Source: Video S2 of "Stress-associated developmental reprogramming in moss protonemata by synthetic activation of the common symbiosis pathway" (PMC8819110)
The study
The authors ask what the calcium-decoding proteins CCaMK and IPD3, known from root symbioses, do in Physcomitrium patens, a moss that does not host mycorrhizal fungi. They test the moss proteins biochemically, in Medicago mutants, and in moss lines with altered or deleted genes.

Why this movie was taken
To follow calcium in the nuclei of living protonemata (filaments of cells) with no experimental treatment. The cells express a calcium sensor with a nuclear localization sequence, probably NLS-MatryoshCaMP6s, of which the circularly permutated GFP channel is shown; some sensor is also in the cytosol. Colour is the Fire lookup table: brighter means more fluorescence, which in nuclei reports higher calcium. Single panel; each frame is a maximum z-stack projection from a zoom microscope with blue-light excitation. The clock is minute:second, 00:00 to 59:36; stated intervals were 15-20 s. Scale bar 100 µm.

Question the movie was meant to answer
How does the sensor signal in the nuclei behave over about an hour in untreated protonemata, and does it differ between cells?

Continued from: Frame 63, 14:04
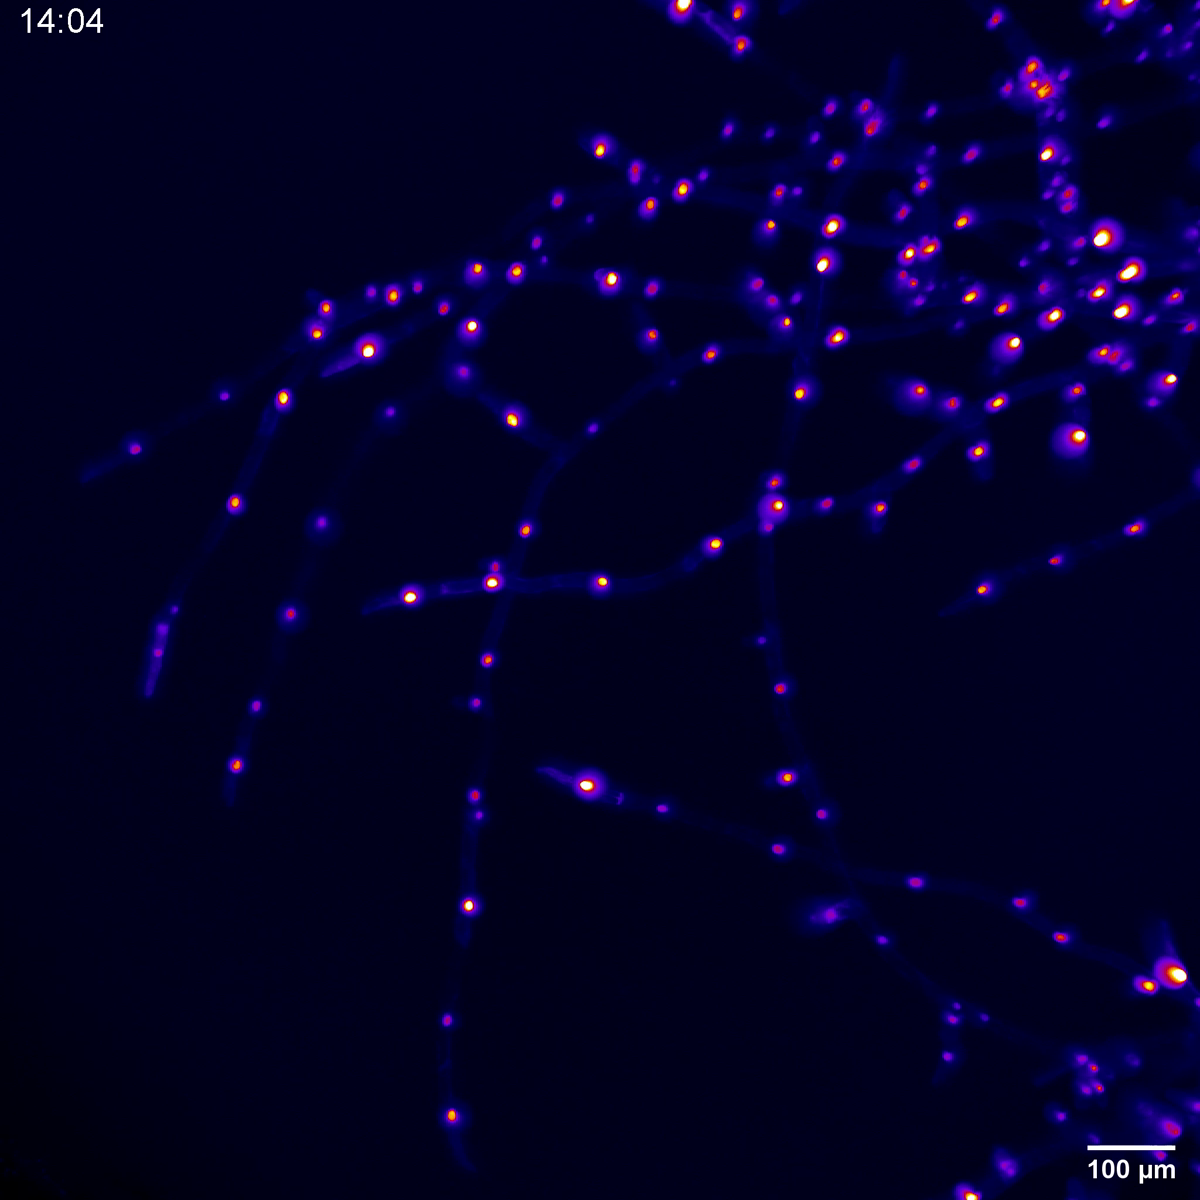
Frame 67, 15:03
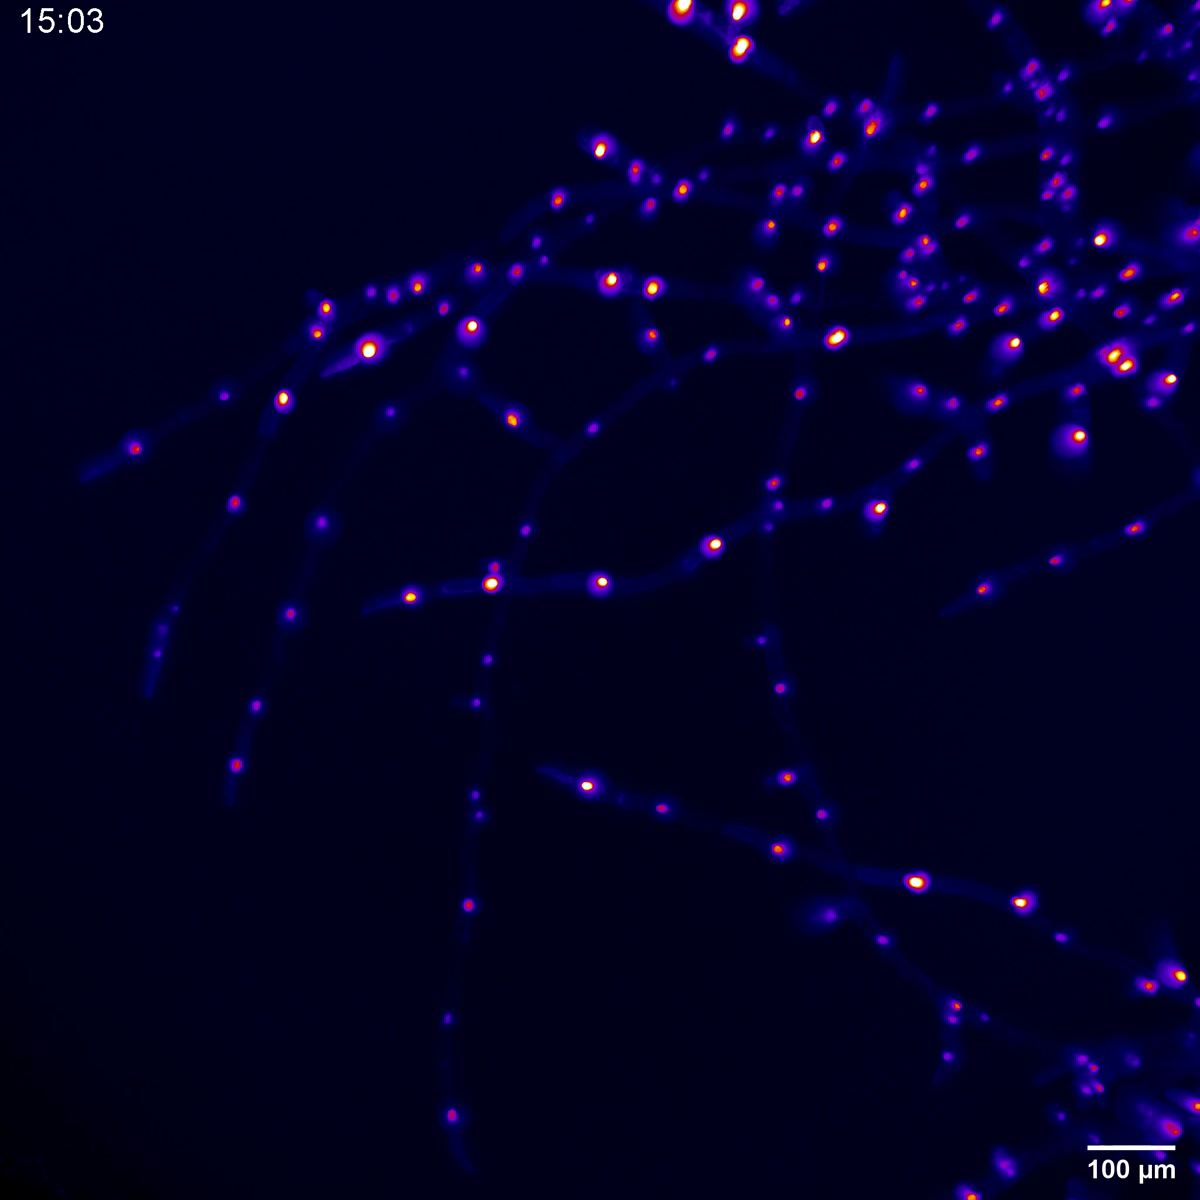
Calcium relays end as well as start here, and their recovery can follow the firing order. In the filament running down through the network, the nuclei that fired in sequence now fade in roughly the same sequence. The next cell outward rises only modestly around 14:24 and the one beyond stays dim, so the relay probably died out, perhaps because the messenger fell below threshold or that cell was refractory.

On the lower filament, cells at the network end fade while two mid-filament nuclei surge together by 14:44. The next toward the apex rises slightly by 15:03, so the signal probably now runs tipward, opposite to its earlier direction. Meanwhile the apical cell clears its cytosolic glow while its nucleus stays bright.

A branch-point cell loses its cytosolic signal by 14:24 as a nearby side-branch nucleus brightens. The long descending filament recovers nearly throughout, whereas two touching network nuclei surge beside fading neighbours, which argues against bleaching. The dividing cell returns to low calcium, leaving its daughter nuclei as two faint compact spots about 56 µm apart and only a weak band where the patch between them was.

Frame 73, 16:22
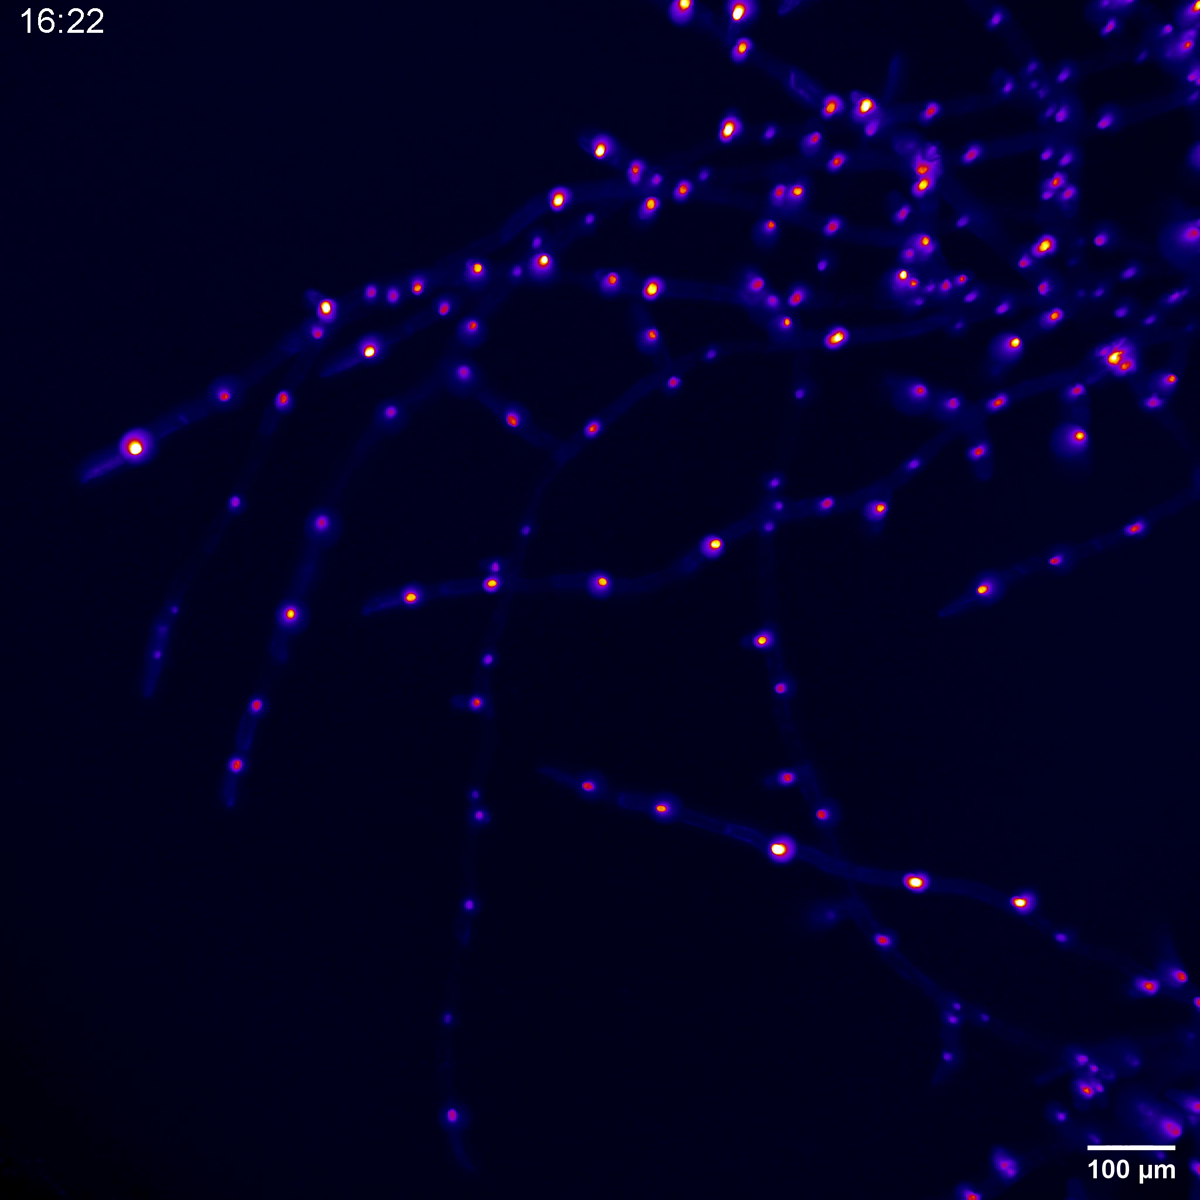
Calcium relays continue, and the lower filament now supports the tipward spread I suspected. The cell ahead of its two bright mid-filament cells surges by 15:43, gaining a cytosolic halo, and the next toward the apex rises more weakly by 16:02. The apical cell loses its own earlier signal over the same period, so it is recovering from a separate transient.

The leftmost apical cell climbs gradually for over a minute, ending with a very bright nucleus and cytosol bright to its tip. Its rear neighbour rises only later and modestly, which fits spread away from the apex, although cells nearer the network also brighten and may have fired independently.

In the filament running down through the network, a cell farther out brightens from about 15:43, so I may have judged that relay dead too early; dim cells in between make a separate start equally possible.

The filament behind the dividing cell clears calcium, while that cell stays quiet and its two daughter nuclei hold about 55 µm apart.

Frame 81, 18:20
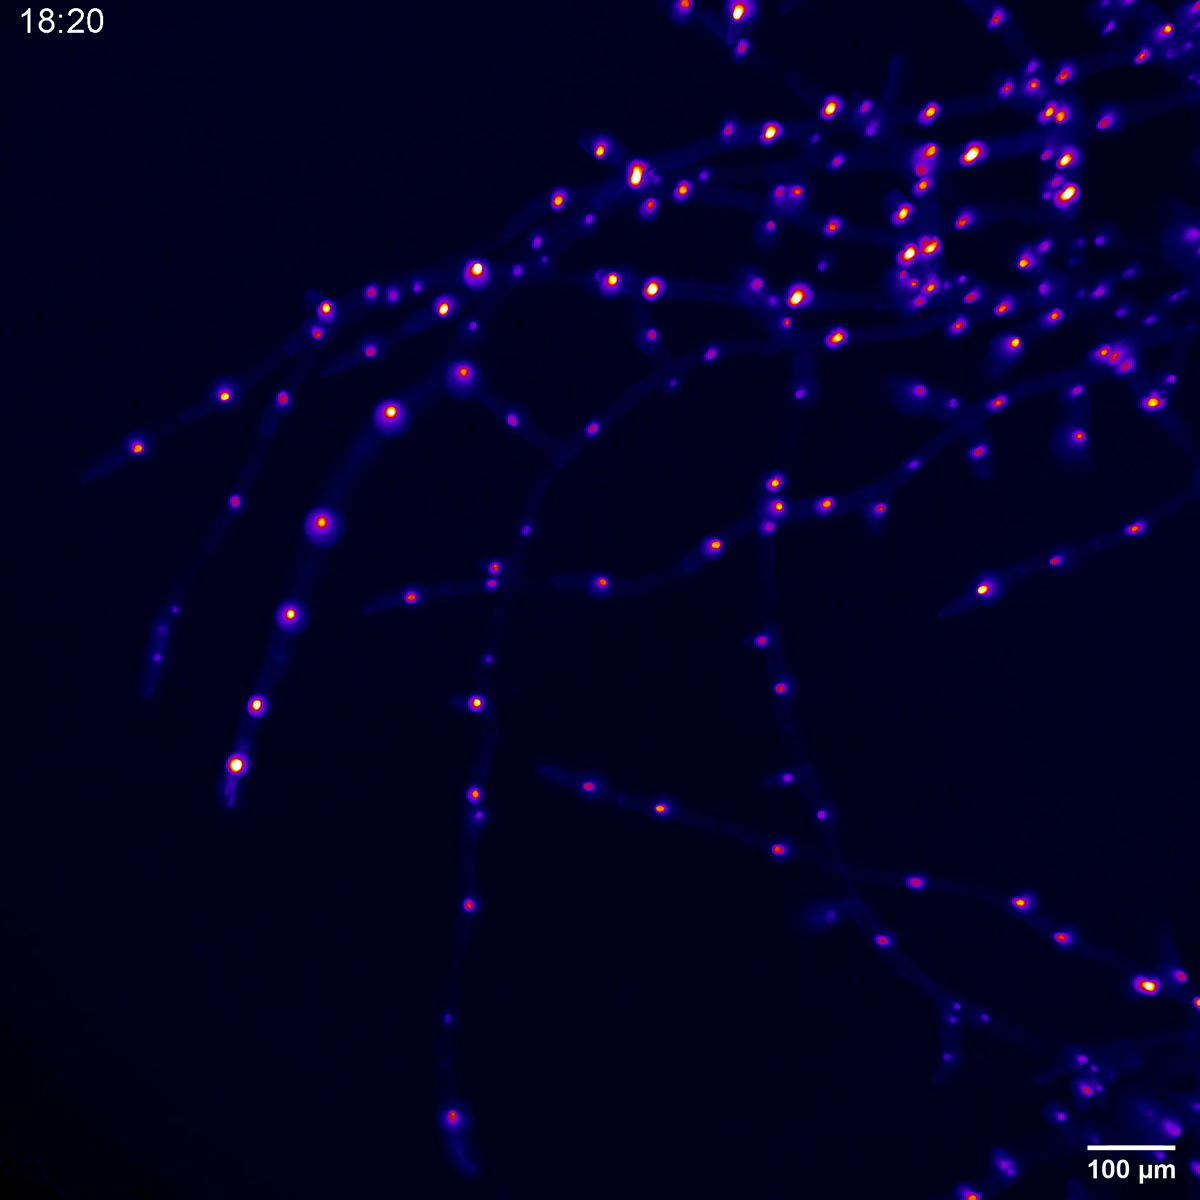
Calcium spreads both ways along the outer filament beside the dividing cell, the clearest two-way relay so far. The third cell from the apex is already active at 16:22. Its network-side neighbour follows, surging with a broad cytosolic halo by 17:01, while tipward the next cell is bright by 17:21 and the apical cell by 18:00. This suits a signal crossing plasmodesmata, but the cell nearest the branch junction peaks before the one linking it to the relay, so it probably started separately.

In the leftmost filament, the rear neighbour I called modest keeps rising to a clear peak around 17:21 as the apical cell clears its calcium, which strengthens inward spread. On the lower filament, the tipward relay weakens: the second cell from the apex peaks around 17:01–17:21, but the apical nucleus stays dim.

Many network nuclei surge in clusters by 18:00, so their earlier dimming was largely reversible and not just bleaching. The dividing cell keeps low calcium, and its daughter nuclei are now about 58 µm apart.

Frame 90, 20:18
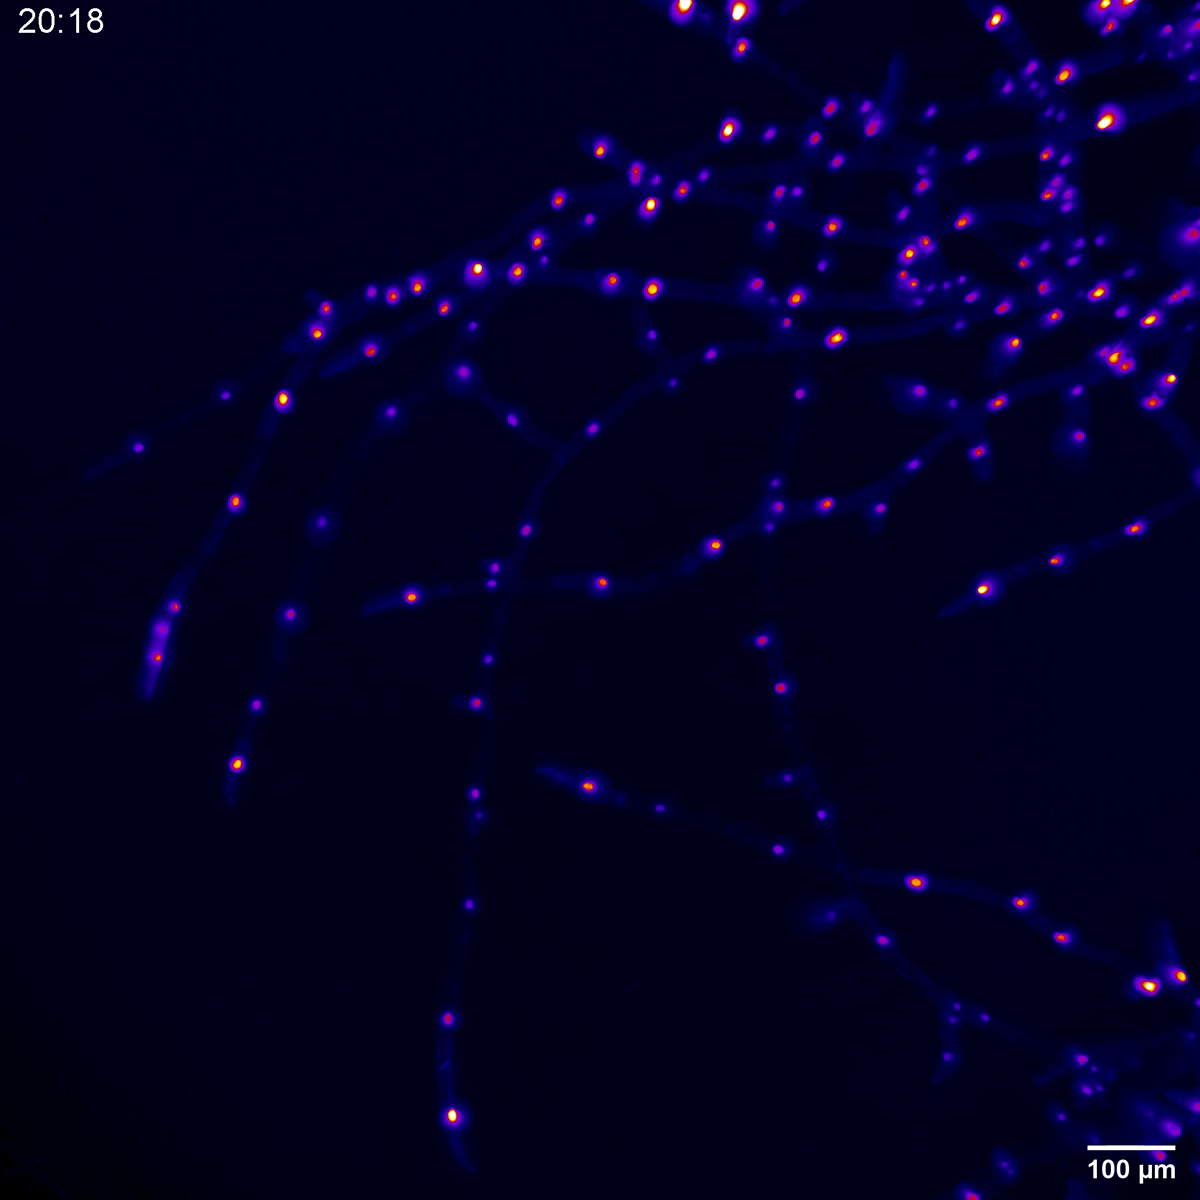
A calcium relay now reaches the dividing cell. In its filament, the cell nearest the branch junction surges by 18:59 and its tipward neighbour is bright by 19:39. The apical stretch then brightens throughout by 20:18, and both daughter nuclei rise together, about 62 µm apart, with the old patch between them glowing only diffusely. Because the leftmost filament, which had relayed inward, dims first, the signal may have crossed the junction into this filament. Other cells brighten from there toward the network.

The outer filament beside it clears calcium behind the tip, while the apical cell, which fired last, stays brightest, so recovery broadly follows firing order. The long filament's apical nucleus surges by 18:59, and the next cell back rises by 20:18. The lower filament's apical nucleus brightens as the cell behind it fades, so I probably judged that tipward relay as weakening too soon.

Most network clusters subside together by 19:39, yet a separate group peaks then, so the network's cells remain out of step.

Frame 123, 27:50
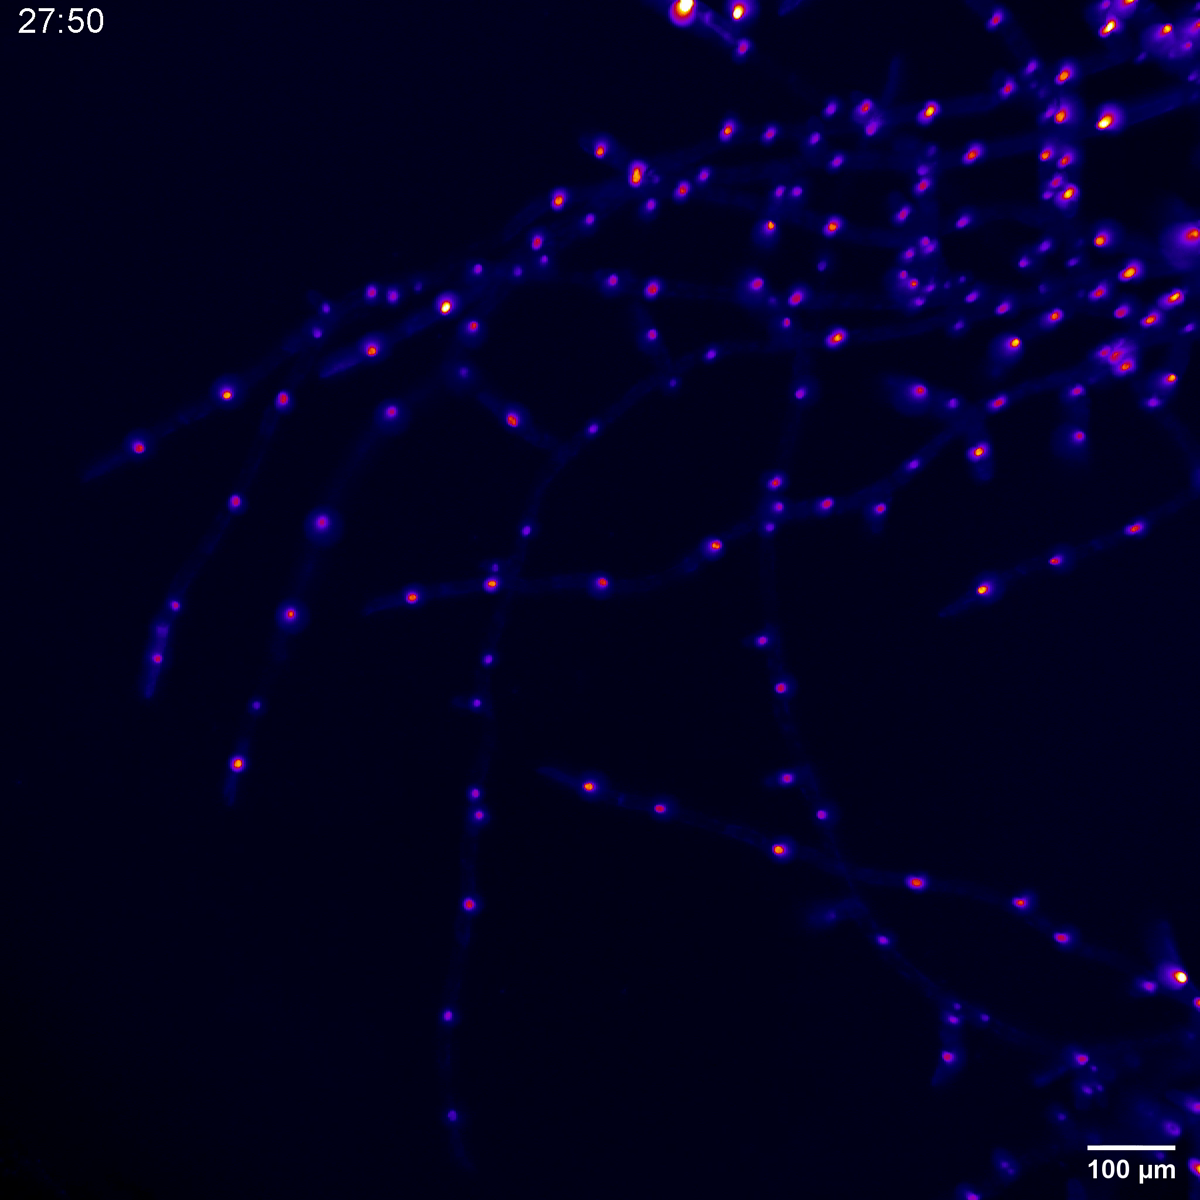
The filaments now repeat calcium relays along paths seen before, so these cells recover and fire again within minutes. In the long descending filament, the tip cell's calcium falls as the next cell back peaks by 21:17 and the two beyond by 22:55; the tip fires again by 25:13. The lower filament relays tipward, from third cell to second to apical, over about two minutes. The leftmost filament again fires from its apex inward, and its neighbour beyond the dividing cell again passes calcium tipward to the apex by 26:31, each roughly eight minutes after the last round. Recurring order favours coupled cells, probably with the most excitable starting each round, over chance timing.

Other filaments, including the free-ending one beside the network, hold nearly steady nuclear signal, so activity differs between cells.

In the dividing cell, calcium peaks near 21:17, falls, and returns by 26:31; both daughter nuclei rise and fall with it and remain compact in the quiet spells. By 27:50 they are about 65 µm apart with a faint zone between them, as expected of two sister cells that have each regained a nucleus.

